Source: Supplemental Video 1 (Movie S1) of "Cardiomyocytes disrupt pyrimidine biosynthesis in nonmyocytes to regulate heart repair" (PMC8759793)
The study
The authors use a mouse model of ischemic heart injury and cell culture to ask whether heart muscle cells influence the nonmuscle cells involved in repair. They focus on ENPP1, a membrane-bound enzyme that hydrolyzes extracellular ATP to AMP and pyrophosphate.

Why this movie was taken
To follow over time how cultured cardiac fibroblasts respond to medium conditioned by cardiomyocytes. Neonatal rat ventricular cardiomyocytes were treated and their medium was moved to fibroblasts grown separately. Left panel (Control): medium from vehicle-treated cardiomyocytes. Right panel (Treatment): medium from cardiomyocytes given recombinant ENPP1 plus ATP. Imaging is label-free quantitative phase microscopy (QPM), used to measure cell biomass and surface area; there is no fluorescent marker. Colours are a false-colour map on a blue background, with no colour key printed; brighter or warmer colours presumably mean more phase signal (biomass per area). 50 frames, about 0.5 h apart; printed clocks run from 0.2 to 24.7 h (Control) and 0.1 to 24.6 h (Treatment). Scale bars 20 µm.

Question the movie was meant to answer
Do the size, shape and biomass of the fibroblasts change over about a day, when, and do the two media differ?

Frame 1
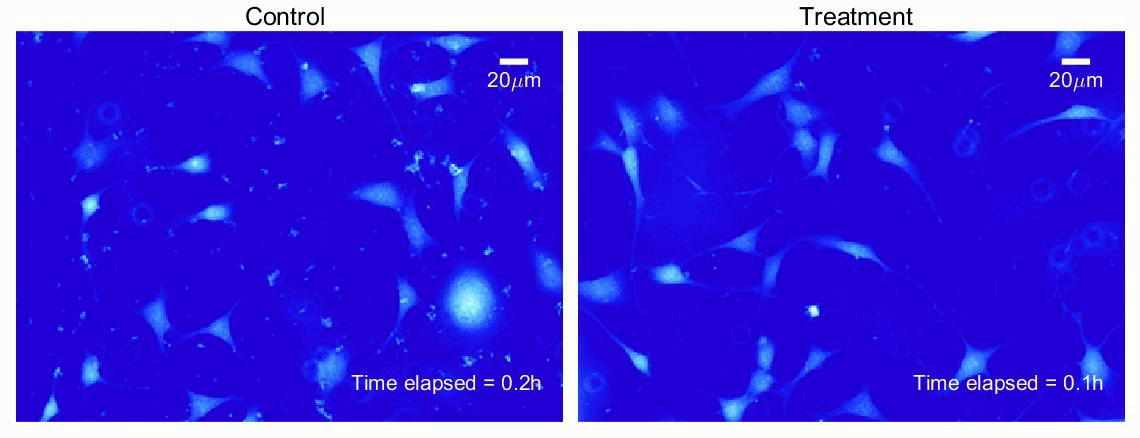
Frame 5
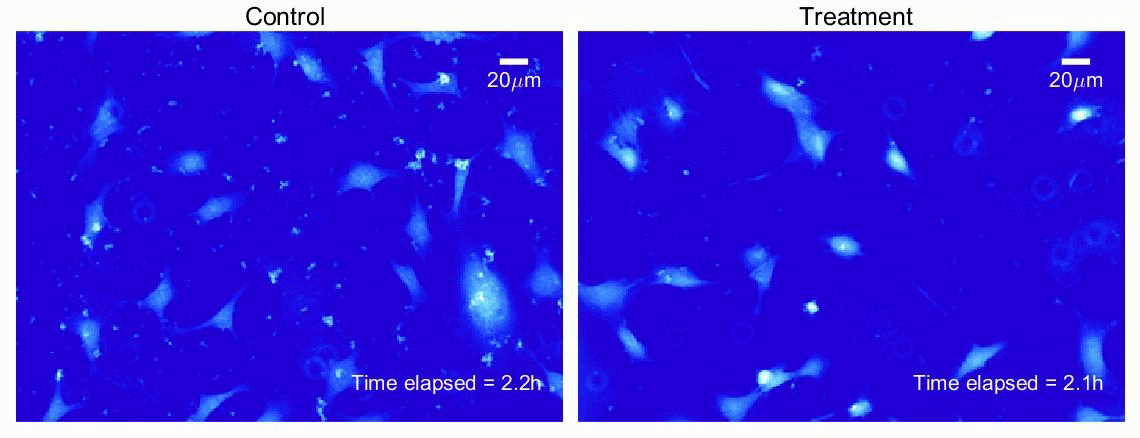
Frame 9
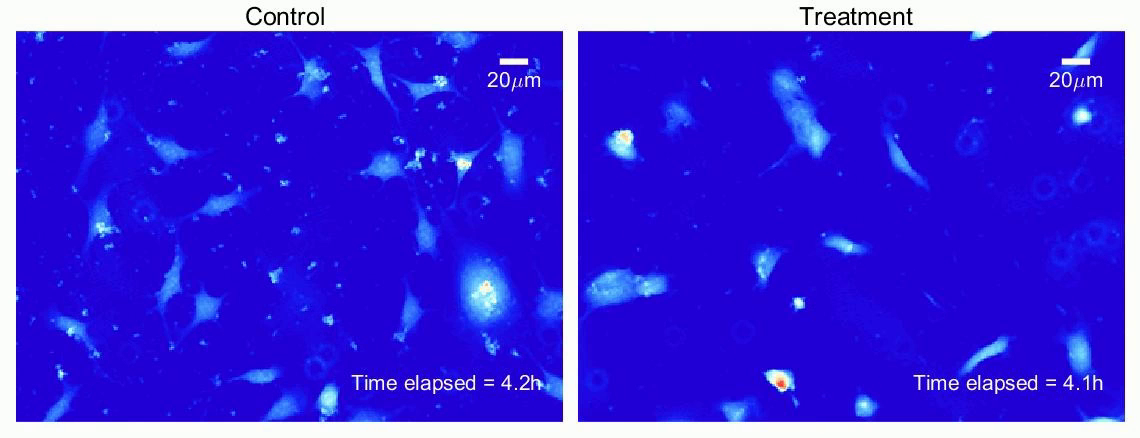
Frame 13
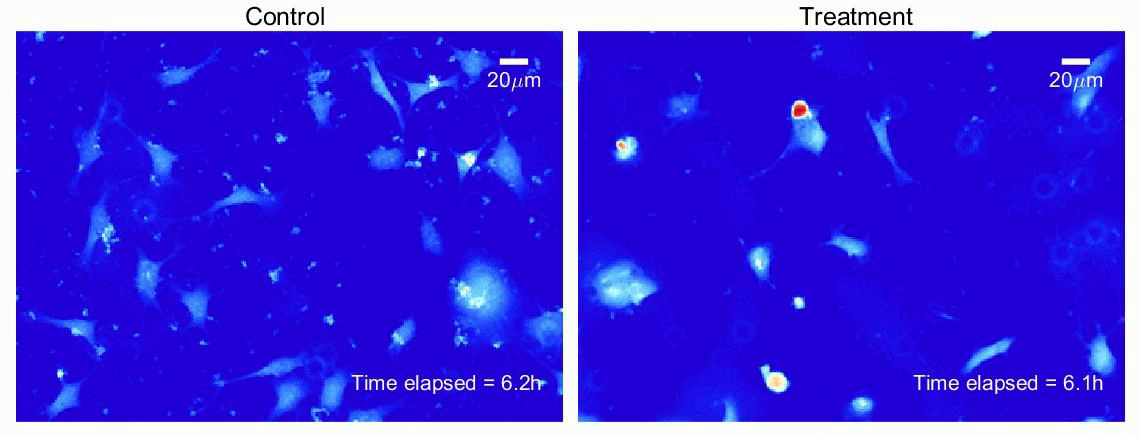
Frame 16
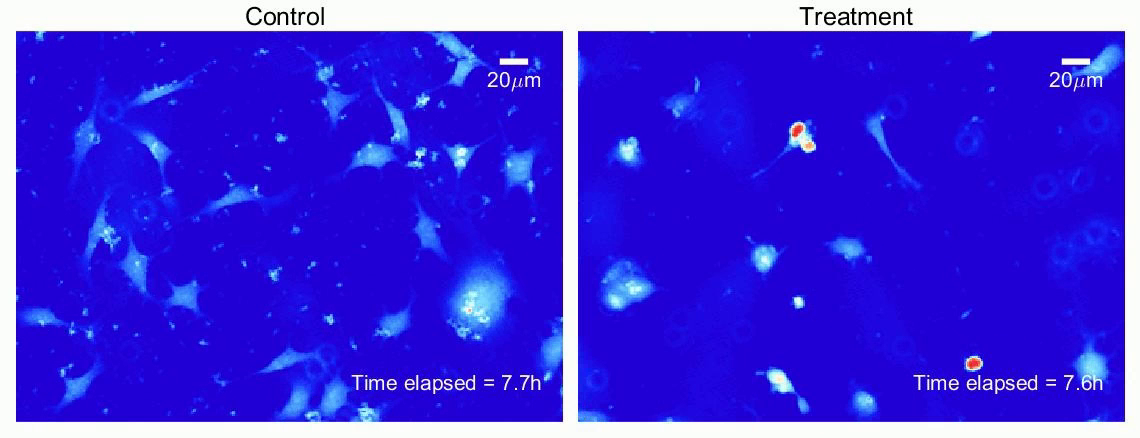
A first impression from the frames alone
Retraction and hauling together of neighbours begins within an hour, hours before the first loss of mass. Seen: long bridges shorten from about 0.6 h and separate cells become compact groups by about 2 h, yet abrupt phase loss starts only near 6.6 h. Control cells largely keep their processes. Established knowledge: nucleotide and adenosine receptors act within minutes, while metabolic failure usually takes hours. Inference: there may be an early contractile or adhesion response that is separable from later death. Serum, temperature or pH shock is a rival.

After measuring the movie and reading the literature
Fibroblasts pull in their arms before dying
In the one treated field filmed, fibroblasts lost most of their long thin arms within two to three hours and at least three groups drew together, about four hours before material was lost from the field; of four cells followed by eye, one re-grew its arm and survived, and the cause is untested.

What is missing comes first: the movie has one treated and one control field, no frame before medium exchange, and no blocker, rescue or myocyte-free medium. It can show that an early change happened, not why.

Heart fibroblasts in culture are held out by long thin arms. In the treated field these are present at 0.1 h and mostly gone by 2-3 h, while three groups of cells draw together. Thin-process length falls 82% between frames 1-2 and 5-8, and by 81-88% over four thresholds; control ranges from -15% to +63% and is noisy because of debris. Separate bodies drop from 22-25 to 16-17 against 25-27 in control. The colour-derived signal rises to 4.6 h and falls only from 6.6-7.6 h, so this is redistribution rather than loss. Drift and focus do not explain it.

Some measurements do not show the change. Body area rises at first, only 3 of 6 seeded cell bodies shorten, and median low-threshold length has no clear trend. The effect is in the thin arms and in gathering, not in a uniform shrinking of bodies. 'Most spindle cells' remains a visual impression.

Is it simply the start of dying? Four cells that lost arms had different fates: one regrew its tail by 4-5.6 h and persisted, two condensed at 7.6 h and about 11 h, and one condensed early, partly relaxed and joined a neighbour. So arm loss does not fix the time of death, but reversal is 1 of 4.

The cause is open. The medium carries about a thousandfold more adenosine than vehicle medium, and cardiac fibroblasts have A2B receptors (abstracts), so a receptor response is a fair inference. A shock limited to the treated well would look similar and also explain recovery; the serum-free, myocyte-conditioned control medium weakens that rival but does not remove it. Contraction is not distinguished from loss of adhesion.

The source paper states stable area for 12 h, then apoptosis, and Fig S2M-P plots body area and mass. It does not mention early process loss; a body mask hardly registers thin arms. Fibroblast retraction by a soluble factor is known, for example 12(S)-HETE through RHO/ROCK; only the setting and its timing before death are new. The test is imaging from before exchange, in repeat wells, with death blocked by uridine or cell-cycle arrest.

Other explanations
1) Well-specific handling (temperature, pH, wash shock, coating), 30%. FOR: one field per arm, fields differ in debris and starting shape, change starts at the first frames, cell B and total process length partly recover after 3.6-4.6 h. AGAINST: control also received serum-free myocyte-conditioned DMEM/ITS and shows no comparable net loss. Cannot be excluded.
2) First step of the reported apoptosis, 20%. FOR: 2 of 4 followed cells (C, D) later collapse, and some cells condense at 1.6-3.6 h; shape change commonly precedes apoptosis (established knowledge). AGAINST: lead of about 4 h, regrowth in B, no field-level signal loss until 6.6 h.
3) Another constituent (pyrophosphate, residual ATP, adenine) rather than adenosine: part of the 40% medium-factor share, not separable here. PPi-conditioned medium did not kill at 48 h; its early effect is not reported.
4) Ordinary motility, 5%. Control cells also retract single tails, without net merging.
5) Focus, display or threshold artefact, 5%. Four thresholds agree in treated and rings keep contrast, but colours are uncalibrated.

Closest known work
Nearest mechanism paper opened: PMC5390003 (passages): tumour spheroids and 12(S)-HETE make fibroblasts retract within 6 h via calcium, RHO/ROCK and MLC2. Same: soluble factor from another cell type, fibroblast retraction in hours. Differs: tumour lipid, no nucleotides, no later death described in the passages read. Left as new: early process loss in this cardiomyocyte-medium setting, before the reported death.
PMC8759793 (source; opened): same movie; reports late death and stable area to 12 h.
PMC7463699 (passages opened): phase imaging of fibroblast dry mass and rear retraction; FAK depletion and spreading.
PMC11240470 (passages opened): ENPP1-Fc, CD73, adenosine and PKA slow smooth muscle proliferation; no retraction in the passages returned.
PMC10997572 (passages opened): A2B in rat cardiac fibroblasts; no rapid shape response in the passages returned.
PMC5492828, PMC5418340 (abstracts only): A2B and cAMP in cardiac fibroblasts. The search matched titles and abstracts only, so absence is weak evidence.

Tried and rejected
Body area as a retraction measure: rises rather than falls as cells thicken and merge. Body length of six seeded cells: 3 of 6 shorten, so it does not support a uniform shortening. Low-threshold median length: no clear trend. Opening-based thin-structure skeleton: treated falls 1249 to 742 by frame 8 but debris contaminates control. Tracking past merges: A jumps to a neighbour at frame 13, I lost at frame 7, E includes the clock. Apparent loss of A at about 7 h: it joins a neighbour that leaves the box, so not counted as death. Biomass from colours: no key, direction only. Correlation of retraction with death time: too few cells.

